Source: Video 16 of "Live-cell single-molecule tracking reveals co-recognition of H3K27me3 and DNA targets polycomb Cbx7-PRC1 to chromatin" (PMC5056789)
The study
The authors tag each of five Cbx proteins (Cbx2, 4, 6, 7, 8; subunits of the Polycomb complex PRC1) with HaloTag, express them at low, uninduced levels in living mouse embryonic stem cells, and track single molecules to measure how they move and bind chromatin. They compare wild-type cells with cells lacking Polycomb components.

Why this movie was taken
It is one of a set filming each HaloTag-Cbx protein in Ezh2 knockout cells. Ezh2 is the catalytic subunit of PRC2, which places the histone mark H3K27me3. Here the protein is HaloTag-Cbx6, labelled sparsely with the dye JF549 (shown in green); the spots are single labelled molecules. Inclined (HILO) illumination, single panel, 30 ms exposures without dark interval, 300 frames, clock 0 to 8970 ms. Movies of this type were used to sort molecules by diffusion speed. Scale bar 2 µm.

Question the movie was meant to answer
How do single Cbx6 molecules move in cells without Ezh2, and what share stay in place rather than diffuse?

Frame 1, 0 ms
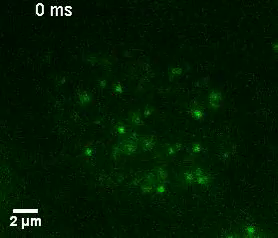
Cbx6 is being followed one molecule at a time in the nucleus of a living mouse embryonic stem cell. Cbx proteins are the chromodomain subunits of canonical PRC1, a complex that helps keep developmental genes silent. In the standard model, PRC2 writes H3K27me3, the chromodomain reads it, and PRC1 is held at those sites. Cbx6 may be an exception: in other stem-cell work its binding to target genes survived PRC2 depletion (PMC5663739), so PRC1 partners, DNA or another mark could hold it. Ezh2 knockout cells also lose most H3K27me3 in bulk but keep it at most target sites through Ezh1 (PMC6459869). The experiment asks how much Cbx6 binding survives, with the wild-type comparison lying outside this movie.

Some twenty-five to thirty signals scatter over a region some 12 µm across, probably one nucleus whose edge is unlabelled, with further signal at the margins probably from neighbouring cells. A few molecules form compact, bright spots, as expected if they barely moved during the 30 ms exposure and so might be chromatin-bound. Others make dim smears 1 to 2 µm wide, consistent with molecules diffusing during the exposure, though an immobile molecule out of focus would look similar. Cbx6 thus probably exists in both slow and mobile states, but one frame cannot establish binding; that requires spots to stay put over successive frames.

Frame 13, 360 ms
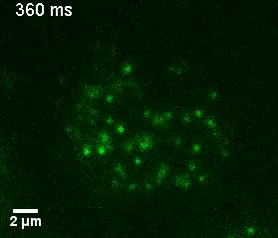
About half of the Cbx6 signals are now holding their place, most likely on chromatin, while others turn over around them. About fifteen signals in this nucleus recur within about 0.25 µm of their starting positions across the 360 ms, including a bright molecule on the right side and another about 3 µm below it. A molecule diffusing at 1 µm²/s would typically stray over 1 µm in that time, so these are probably bound, and some Cbx6 binding seems to survive without Ezh2. Residual H3K27me3 or contacts independent of that mark could hold them; the movie cannot tell these apart.

Many other signals appear or vanish within 60 ms, consistent with diffusing molecules crossing the thin focal layer. One spot in the upper nucleus is compact for about 180 ms, then gives way to a dimmer blur near the same place, which fits a held molecule drifting out of focus better than a clean release.

Two blurred patches near the nuclear centre also stay put throughout, so these smears are more likely immobile, out-of-focus molecules than mobile ones.

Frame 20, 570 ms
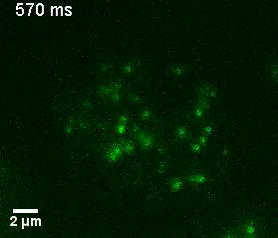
Cbx6 keeps splitting into a stable group and a mobile pool. About fourteen signals in this nucleus stay within about 0.25 µm of where they were 210 ms ago, when diffusion at 1 µm²/s would carry them roughly 0.9 µm. These molecules are probably riding on chromatin, which strengthens the case that some Cbx6 binding persists without Ezh2.

Around them most other signals turn over. A sharp spot in the lower nucleus is gone within 30 ms, and smears 1 to 2 µm long appear beside stationary spots and change shape from one exposure to the next, as expected of molecules diffusing past bound ones, though overlapping molecules would look similar. One bright spot on the lower left holds until 420 ms, then gives way to a shifting blur by 480 ms. That could be Cbx6 letting go of chromatin, or bleaching or defocus as another molecule passes; crowding prevents a secure link.

The held spots make up somewhat under half of the signals at any instant, but this is not yet a bound fraction, because fast molecules blur and leave focus.

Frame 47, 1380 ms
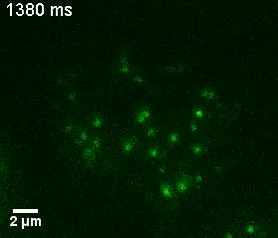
Several Cbx6 molecules have now probably stayed bound since the movie began 1.4 s ago, long enough to suggest real residence on chromatin rather than brief pauses. About nine signals in this nucleus recur at nearly the same sites across the 810 ms, most within about 0.2 µm, while diffusion at 1 µm²/s would carry a molecule about 1.8 µm. Seven of them were already there in the first exposures, including the bright molecule on the right side. One in the upper nucleus creeps roughly 0.3 µm, which slow local chromatin movement could explain. Rebinding or replacement at the same site cannot be excluded, but the spots recur in nearly every exposure, so single held molecules are likelier.

The slow pool also loses members. A bright compact molecule left of centre, held since the start, is gone after 600 ms, and a blurred held one at the centre follows by about 690 ms, through release, bleaching or defocus. The bright lower-left cluster present at 570 ms disperses by 720 ms, as diffusers would. Several compact spots at 1380 ms were absent 120 ms earlier, so their sharpness alone does not show binding. Without Ezh2, Cbx6 thus still has a persistent bound-like group, whose anchor remains unidentified.

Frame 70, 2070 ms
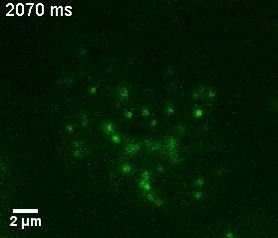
Cbx6's slow pool is now itself turning over, with some molecules staying put while others leave and new ones settle. The bright one on the nucleus's right side stays within about 0.1 µm for all 690 ms, against roughly 1.7 µm expected for diffusion at 1 µm²/s, and has been at this site since the movie began, about 2.1 s, so it is almost certainly held. A neighbour about 3 µm below, also present from the start, holds until about 2010 ms and is gone by 2070 ms, as is a spot in an adjacent cell. Unbinding, bleaching and defocus remain equally open.

In the left-central nucleus, a molecule absent at 1380 ms appears by 1530 ms and keeps its site to 2070 ms. This may be Cbx6 newly engaging chromatin, or a bound molecule entering focus. Either way, long holding is not confined to the molecules seen earlier.

Diffusers still exchange around them. The roughly 2.5 µm chain low in the nucleus is probably several molecules, since one would need implausibly fast diffusion to cover it in 30 ms.

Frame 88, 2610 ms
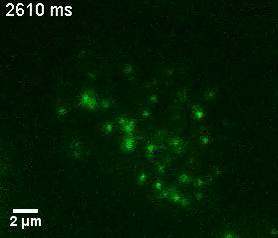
The slow Cbx6 pool stays occupied while its members change. About ten molecules in this nucleus hold to within about 0.2 µm for the whole 540 ms, when diffusion at 1 µm²/s would carry them roughly 1.5 µm. They include the bright one on the right side, now at the same site for 2.6 s since the movie began, and a close pair at lower right that dims toward the end. The pair's upper member has also been there from the start. Chromatin binding that outlasts the loss of Ezh2 remains the likeliest reason, though the anchor is unknown.

Turnover runs both ways. A molecule at the far left, in place for about 2 s, holds until about 2430 ms and is gone by 2520 ms. A central spot is compact by about 2100 ms and keeps its place to 2610 ms, while another, lower down, appears by 2430 ms and also stays. These may be new binding events, or bound molecules entering focus.

The mobile pool exchanges much faster: the long smears at 2160 ms, probably overlapping diffusers, have dispersed by 2250 ms. A low spot shifting about 0.6 µm between 2340 and 2520 ms could be one slowly moving Cbx6, but crowding prevents a secure link.

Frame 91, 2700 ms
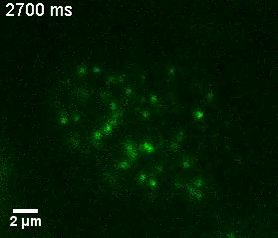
Cbx6's two speeds separate clearly here: over 90 ms the held molecules barely move while the mobile ones rearrange with almost every exposure. At least twelve signals in this nucleus recur at their sites, most within about 0.2 µm, against roughly 0.6 µm for diffusion at 1 µm²/s. They include the bright molecule on the right side, now held for about 2.7 s. Because the interval is short, it adds little to the case for stable binding on its own.

A large patch at upper left shrinks to a compact spot by 2640 ms and is gone by 2670 ms, probably as mobile molecules disperse or leave focus. At 2700 ms a roughly 2.6 µm chain appears around a held molecule in the left-central nucleus, most likely diffusers passing it.

The held central signal brightens, then looks elongated by 2700 ms, perhaps because a second molecule overlaps it. In the lower nucleus, a spot vanishes at 2640 ms and another appears about 0.4 µm away by 2670 ms. This could be a slow mover or a replacement.

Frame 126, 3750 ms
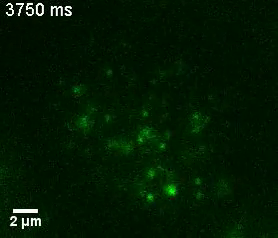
A core of Cbx6 molecules stays held across the whole second while others of the slow pool drop out. A compact one in the upper centre of the nucleus and a close pair at lower right keep their sites to within about 0.2 µm across 1050 ms, against roughly 2 µm for diffusion at 1 µm²/s. The upper-centre molecule and the pair's upper member have been in place since the movie began, 3.75 s, and the lower member since about 1.8 s. They are most likely chromatin-bound, strengthening the case for lasting binding without Ezh2, and the pair's earlier dimming was not departure.

The bright molecule on the right stays compact until about 3390 ms, roughly 3.4 s in all, then leaves a dimmer signal at nearly the same site. A separate blur settled just below it from about 2760 ms. The bright left-central molecule is gone after about 3270 ms, the held central signal becomes diffuse by 3390 ms, and one lower down is gone by 3570 ms. Release, bleaching and defocus all fit, so these durations are not unbinding times.

Smears elsewhere keep changing, as the mobile pool did before. The brightest spot at 3750 ms, low in the nucleus, was absent 180 ms earlier and could be overlapping molecules, so its binding is untested.

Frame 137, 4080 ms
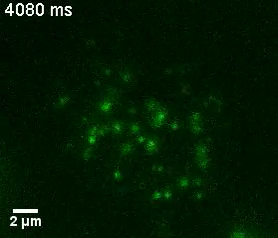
Cbx6 keeps a small set of molecules anchored while its mobile pool reshuffles. A compact molecule in the centre of the nucleus stays within about 0.1 µm across 330 ms, against roughly 1.2 µm for diffusion at 1 µm²/s. The lower-right pair also keeps its sites; its upper member has now been held since the movie began, about 4.1 s. These are most likely bound to chromatin despite the loss of Ezh2.

The brightest spot at 3750 ms fails the same test: it is gone by 3810 ms, so it was probably a brief stop or a chance overlap of diffusers. The long-held upper-centre molecule stays until 3870 ms and is gone by 3900 ms, in a single step after almost 3.9 s, as loss of one molecule should look; release and bleaching fit equally. Another on the left appears by 3960 ms and keeps its site to 4080 ms, perhaps newly engaged or newly in focus.

A broad patch on the right also stays in place, probably held molecules out of focus, so blur again need not mean mobility. Mobile smears around the lower-right pair disperse by 3960 ms.

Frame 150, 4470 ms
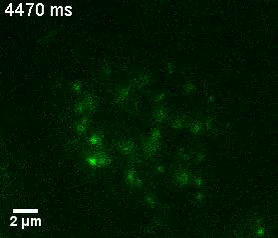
Cbx6's held molecules include both newcomers and long stayers, while others drop out. The left-hand molecule that appeared by 3960 ms has now kept its site for about half a second, moving no more than roughly 0.2 µm where diffusion at 1 µm²/s would give about 1.4 µm. A merely passing molecule would not do this, so it was probably bound from arrival or came into focus already bound. The lower-right pair also persists, its upper member for about 4.5 s and its lower for about 2.7 s, so lasting attachment without Ezh2 still looks likeliest.

The compact central molecule is gone after about 4200 ms, and the dim signal left at the right-hand bright site goes after 4230 ms, through release, bleaching or defocus. A bright upper-central signal gives way to a blur that stays in place, perhaps a held molecule lying out of focus.

The mobile pool moves far faster: a swarm at upper left around 4140–4200 ms has largely dispersed by 4260 ms. The brightest spot at 4470 ms, on the lower left, was not at that site 60 ms earlier, so its binding is untested.

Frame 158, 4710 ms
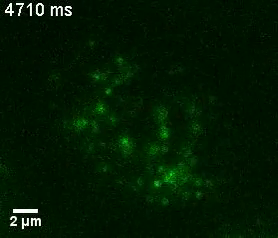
Cbx6's mobile pool does most of the rearranging here, while a few molecules stay anchored. The lower-right pair keeps its sites to within about 0.2 µm across 240 ms, against roughly 1 µm for diffusion at 1 µm²/s. Its upper member has now been held since the movie began, about 4.7 s, and its lower member for about 2.9 s, which extends the evidence for lasting binding without Ezh2. A blurred patch on the right of the nucleus also stays put, consistent with a held molecule out of focus.

The brightest spot at 4470 ms fails the binding test: by 4500 ms the bright signal lies about 1 µm away, and it is gone by 4590 ms. It may be one Cbx6 diffusing and pausing, or two molecules in succession. Above it, the left-hand molecule held since 3960 ms disappears by 4560 ms, after about 0.6 s, through release, bleaching or defocus.

At the upper-left margin, a dim molecule appears by 4590 ms and holds to 4710 ms, perhaps newly bound or newly in focus. The swarm beside the lower-right pair at 4710 ms probably contains several overlapping molecules, so its brightness does not show binding.

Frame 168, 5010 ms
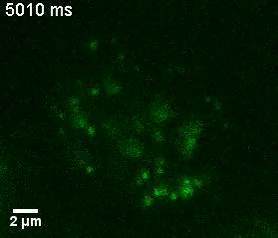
Cbx6's slow pool gains a better-supported member and probably loses an old one. The molecule at the upper-left margin keeps its site to within about 0.2 µm for all 300 ms, against roughly 1.1 µm for diffusion at 1 µm²/s. Held about 420 ms in all, it is most likely bound. In the lower-right pair, the upper partner persists, now about 5 s since the movie began, while the lower one is gone by 4860 ms after about 3 s. Because they lie side by side, a general focus shift is unlikely to explain that loss; unbinding, bleaching or local movement remain open.

A central blur also stays put, consistent with an out-of-focus held molecule. Mobile Cbx6 rearranges faster: a roughly 6 µm band at 4860 ms, too long for one molecule, has dispersed by 4920 ms. At lower left, a compact spot shifts about 0.8 µm in 90 ms, perhaps one slow mover or two molecules in turn, so compactness again does not prove binding.

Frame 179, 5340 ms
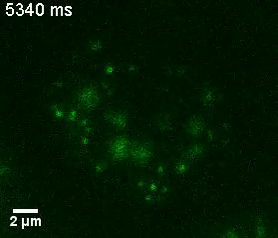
Cbx6 keeps a few molecules locked in place while a crowded mobile group at the lower right of the nucleus disperses. A compact molecule in the lower nucleus and another at the far left edge keep their sites to within about 0.2 µm through the 330 ms, against roughly 1.1 µm for diffusion at 1 µm²/s. The upper-left margin molecule also stays, dimmer, and has now been held for about 750 ms. Such immobility still points to chromatin binding without Ezh2.

The slow pool also turns over. The survivor of the lower-right pair, held since the movie began, stays until 5160 ms and is then gone, after about 5.2 s. A brighter molecule about 1.4 µm away, held for some 450 ms, disappears at the same moment. The shared timing could be chance bleaching or release, or local movement out of focus. A little above them, another is in place by 5160 ms and stays within about 0.1 µm to 5340 ms, perhaps newly bound or newly in focus.

An elongated central band at 5070 ms, probably overlapping diffusers, has broken up by 5130 ms. The bright upper spot at 5340 ms lies about 0.9 µm from one present at 5280 ms, so it could be a released molecule or a replacement.

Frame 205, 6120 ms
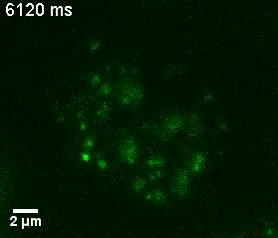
Cbx6 keeps long-held molecules both at the nuclear margins and in the interior while most of the interior reshuffles. The upper-left margin signal and two dim ones toward the right edge recur within about 0.2 µm at well-resolved times across 780 ms, against roughly 1.8 µm for diffusion at 1 µm²/s. A dim molecule low in the central nucleus does the same to within about 0.3 µm, having recurred with few gaps since about 3000 ms, roughly 3 s. Chromatin binding without Ezh2 remains likeliest, although a replacement could go unseen. The upper-left signal has now lasted about 1.5 s but looks double from about 5300 ms, with two parts some 0.5 µm apart, so it probably includes a second molecule. At left, a signal creeps 0.3 to 0.4 µm, perhaps riding on moving chromatin, or several molecules in turn.

The far-left molecule holds until about 5580 ms and a lower-right one until 5460 ms; both are gone by 5610 ms, through release, bleaching or defocus. The bright upper spot at 5340 ms had left its site by 5460 ms, and two compact central-left spots at 6000 ms are gone by 6120 ms, so these were probably brief stops or slow diffusers. A 4 µm arc on the right at 5850 ms, too long for one molecule, breaks up by 6000 ms.

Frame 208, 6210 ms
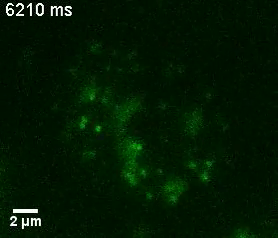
Cbx6's fast exchange dominates this 90 ms, which is too short to add much to the case for lasting binding. The upper-left margin molecule, two dim ones near the right edge and a compact one at the bottom of the nucleus stay within about 0.2 µm, against roughly 0.6 µm for diffusion at 1 µm²/s. The upper-left one has now been held for about 1.6 s.

Three compact molecules at lower left have left their sites by 6150 ms. A dim signal about 0.5 µm from the brightest could be that molecule moving away or a replacement. Two neighbouring blurs behave differently: the one on the right stays put, consistent with a held molecule out of focus, while the one beside it fades by 6180 ms, as a mobile molecule might.

In the centre, a diffuse patch gains a compact core by 6150 ms, perhaps Cbx6 slowing or entering focus. The core then shifts about 0.3 µm, so binding is untested. The chain of nearly 4 µm below it at 6210 ms probably contains several molecules.

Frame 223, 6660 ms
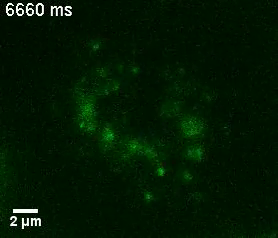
Cbx6 keeps well-supported held molecules in the nuclear interior, not just at its margins. A dim molecule low in the centre keeps its site to within about 0.2 µm across 450 ms, against roughly 1.3 µm for diffusion at 1 µm²/s, and has recurred there with few gaps since about 3000 ms, some 3.7 s. It looks brighter at the end, perhaps through overlap or better focus. The central core left untested at 6210 ms wanders about 0.5 µm, then recurs within roughly 0.3 µm from 6300 ms on, so it too is probably held while smears pass across it. The upper-left margin signal reaches about 2.1 s, probably as more than one molecule, and a left-hand molecule has kept its place for about 1.4 s. All extend the case for lasting binding without Ezh2. The right-hand blur also persists, consistent with held Cbx6 out of focus.

A compact molecule left of centre appears by 6360 ms, lies about 0.7 µm away by 6510 ms and is gone by 6600 ms, perhaps a brief stop or a replacement. Mobile Cbx6 reshuffles faster: the earlier 4 µm chain has broken up by 6300 ms, and the long arc through the left and centre forms within 60 ms, so it must include several molecules.

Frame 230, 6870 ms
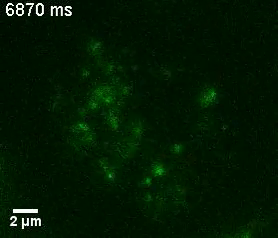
Cbx6 keeps several molecules anchored while the interior loses two that had seemed held. Over 210 ms, the upper-left margin molecule, one at the left and two low in the nucleus stay at or close to their sites, mostly within about 0.2 µm, against roughly 0.9 µm for diffusion at 1 µm²/s. The upper-left one has now lasted about 2.3 s, so binding without Ezh2 remains likeliest. The brighter low one looks stretched at 6720 ms, then recurs at its site, probably because a mobile molecule passed it.

The central core blurs and is no longer compact by 6870 ms. The right-hand blur weakens from 6810 ms and is gone by 6870 ms. Release, bleaching or defocus could explain either loss. Right of centre, another molecule appears by 6720 ms and holds to 6870 ms, too briefly to establish lasting binding.

The long arc breaks up within 30 ms, as expected of several diffusers. A sharp central spot at 6780–6810 ms vanishes by 6840 ms, perhaps a brief stop.

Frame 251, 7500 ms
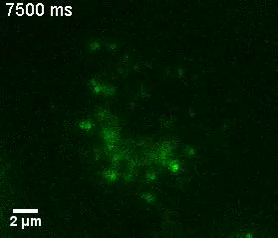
Cbx6 keeps two long-held signals on the left while much of the lower interior changes hands. Across 630 ms the upper-left margin signal and the left one stay within about 0.2 and 0.4 µm of their sites, against roughly 1.6 µm for diffusion at 1 µm²/s. The margin signal has now lasted about 2.9 s, though probably with more than one molecule, and the left one about 2.2 s. Two low interior molecules leave: one at the bottom is gone after about 7170 ms, and the dim one low in the centre after about 7410 ms. The latter had recurred at one site for some 4.4 s, among the strongest cases here for binding without Ezh2, barring unseen replacement.

The slow pool also gains members. A molecule at lower right is in place by about 7000 ms and, apart from a streak across its site at 7200 ms, holds to 7500 ms. A dim right-edge signal recurs until about 7440 ms and is gone by 7500 ms, through release, bleaching or defocus.

A low-left site is occupied at 6870 ms, empty at 6960 ms and bright again at 7500 ms, so matching endpoints alone do not prove holding; this may be a chance revisit. The mobile pool forms a band several micrometres long by 7500 ms, too large for one molecule.

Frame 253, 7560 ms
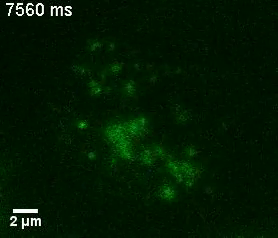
Cbx6's mobile pool reshuffles within two exposures while a few molecules stay put. The upper-left margin signal, its dimmer neighbour, the left-hand one below them and one toward the right edge recur within about 0.2 µm at all three exposures, against roughly 0.5 µm for diffusion at 1 µm²/s. The margin signal now reaches about 3 s, but 60 ms adds little by itself to the case for binding without Ezh2.

The bright lower-right molecule is compact at 7530 ms, then a patch about 2.3 µm wide covers and extends beyond its site. That could be Cbx6 letting go and diffusing away, or bleaching, or mobile molecules passing over one still held.

The low-left molecule is replaced by an elongated smear displaced inward at 7530 ms, and its site is empty by 7560 ms, which supports the earlier suspicion of a brief revisit. The central band breaks up and a patch some 3 µm across forms, too large for one molecule. Its left part lies where a blur already sat at 7500 ms, so it probably combines passing diffusers with held Cbx6 out of focus.

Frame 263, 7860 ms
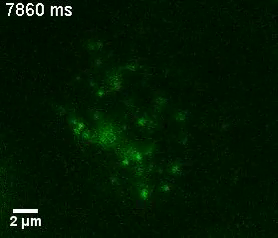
Cbx6 shows more held molecules than the previous crowded frame suggested. At the far left, one stays within about 0.2 µm for all 300 ms, against roughly 1.1 µm for diffusion at 1 µm²/s, and has now kept its place for about 2.6 s. A close partner joins it by 7650 ms and also stays until 7800 ms before other signal crowds the pair. The upper-left margin signal, fainter, reaches about 3.3 s, still pointing to chromatin binding without Ezh2.

As the lower-right patch disperses, a compact molecule is left within about 0.1 µm of the site occupied before, and stays there to 7860 ms. It is probably the one held earlier, merely covered by passing molecules, which would make its stay about 0.9 s.

The left part of the 3 µm central patch does not disperse: a fluctuating blur about 1 µm wide persists there, perhaps out-of-focus held Cbx6 crossed by mobile molecules.

Of the molecules at left, one above the far-left pair shifts about 0.4 µm by 7800 ms, through local movement or replacement. One toward the right edge is gone by 7710 ms, through release, bleaching or defocus.

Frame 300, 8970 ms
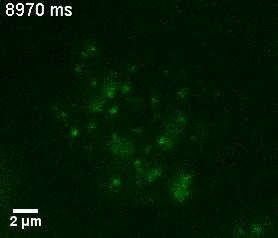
Cbx6 ends the movie with both states still present, held molecules among faster ones, so some binding probably survives without Ezh2, though its anchor remains unidentified. A dim molecule low in the nucleus keeps its site to within about 0.1 µm in every exposure from 7890 to 8970 ms, against roughly 2 µm for diffusion at 1 µm²/s. One toward the right edge and one in the upper nucleus recur within about 0.3 µm from 8220 to 8970 ms. The upper-left margin signal recurs within about 0.4 µm and reaches roughly 4.4 s, but as it looked double for much of that time, it is probably not one molecule throughout.

Other molecules drop out. The far-left one, held about 3.4 s, is gone from its site after about 8700 ms, and the lower-right one holds until about 8220 ms and has left by 8400 ms, through release, bleaching or defocus. Another, at lower left, sits nearly still from 8610 to 8790 ms, then lies about 0.7 µm away by 8970 ms: a slow mover or a replacement.

The central blur persists but shifts and changes shape, so it may combine out-of-focus held Cbx6 with passing molecules. A 2 µm lower-right patch at 8970 ms, absent at 8790 ms, is probably overlapping diffusers. Held signals now number about ten per exposure, against about fourteen at the start, a fall that bleaching could explain. The bound share needs tracking and a diffusion model.

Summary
Cbx6 exists in at least two motional states in this probable single nucleus: a slow group, most likely chromatin-bound, and a mobile pool that rearranges almost every exposure. In the standard model, H3K27me3 written by PRC2 helps hold Cbx-PRC1 on chromatin. Ezh2 loss should remove most of that mark in bulk, yet many molecules still hold. In the first 360 ms about fifteen signals keep their sites to within about 0.25 µm, and seven are still there at 1.4 s. The bright right-hand molecule lasts about 3.4 s from the start, an upper-centre one almost 3.9 s, and the upper member of a lower-right pair about 5.2 s, until 5160 ms. A dim interior site stays occupied with few gaps from about 3000 to 7410 ms. Several holders vanish in a single step, as one molecule should, through release, bleaching or focus changes, while new ones appear. Between them, mobile Cbx6 forms smears and swarms that usually disperse within 30–150 ms. Both behaviours remain at the end, but held signals fall from about fourteen per exposure to six to eight between roughly 6 and 8 s, then about ten. Bleaching could explain this: stably bound H2A in the companion movie drops from about 22 to 5 signals over the same time.

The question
The movie answers it partly. Single Cbx6 molecules move heterogeneously: some stay put while others diffuse, blur and leave focus. The clearest evidence for holding is the set of sites occupied from the start to between 2 and 5.2 s, and the interior site at 3000–7410 ms; mobile exchange shows best at 2610–2700 and 7500–7560 ms. Signals that hold for 300 ms or more within about 0.3 µm make up roughly 40% of those detected (about 45% in the first second), against roughly 85% for H2A, about 20% for Cbx6 in wild-type cells and about 25–30% in Eed knockout cells. These come from one movie each, and blur, crowding, defocus and bleaching bias them, so this is not a bound fraction; that needs many tracked cells and a diffusion model. They give no sign that Cbx6 holding depends on Ezh2. This fits reports that Cbx6 reaches its targets without PRC2 (PMC5663739), but Ezh1 also keeps H3K27me3 at most target sites in Ezh2 knockout cells (PMC6459869), and neither the anchor nor the binding sites are visible here.

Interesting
1. The longest holders last 4 to 5 s, several times longer than the typical held track here of under 1 s. They could be Cbx6 in a more stable binding mode, or simply molecules that escaped bleaching. The upper-left margin signal (4590 to 8970 ms) is a weaker case, because it splits into two parts about 0.5 µm apart from about 5300 ms. Confidence is high for holding, low for a distinct mode. Dark-interval imaging with an H2A bleaching control would test it.

2. Some sites are occupied at widely separated times: a low-left site is filled at 6870 ms, empty at 6960 ms and filled at 7500 ms. Preferred sites could recapture Cbx6, perhaps at Polycomb-rich chromatin. Confidence is low, since chance overlap is likely in a crowded field. Sparser labelling, randomised-position controls and a PRC1 marker would help.

3. Broad patches are of two kinds. The swarm at 4710 ms and the lower-right patch at 7560 ms dissolve quickly, so overlapping diffusers seem likeliest. The left part of the central patch instead persists as a fluctuating blur, 1 µm or more wide, from about 7400 ms to the end. It could be out-of-focus held molecules or a local enrichment; confidence in enrichment is low. Focal stacks, stroboscopic short exposures, sparser dye and freely diffusing HaloTag controls would separate these.

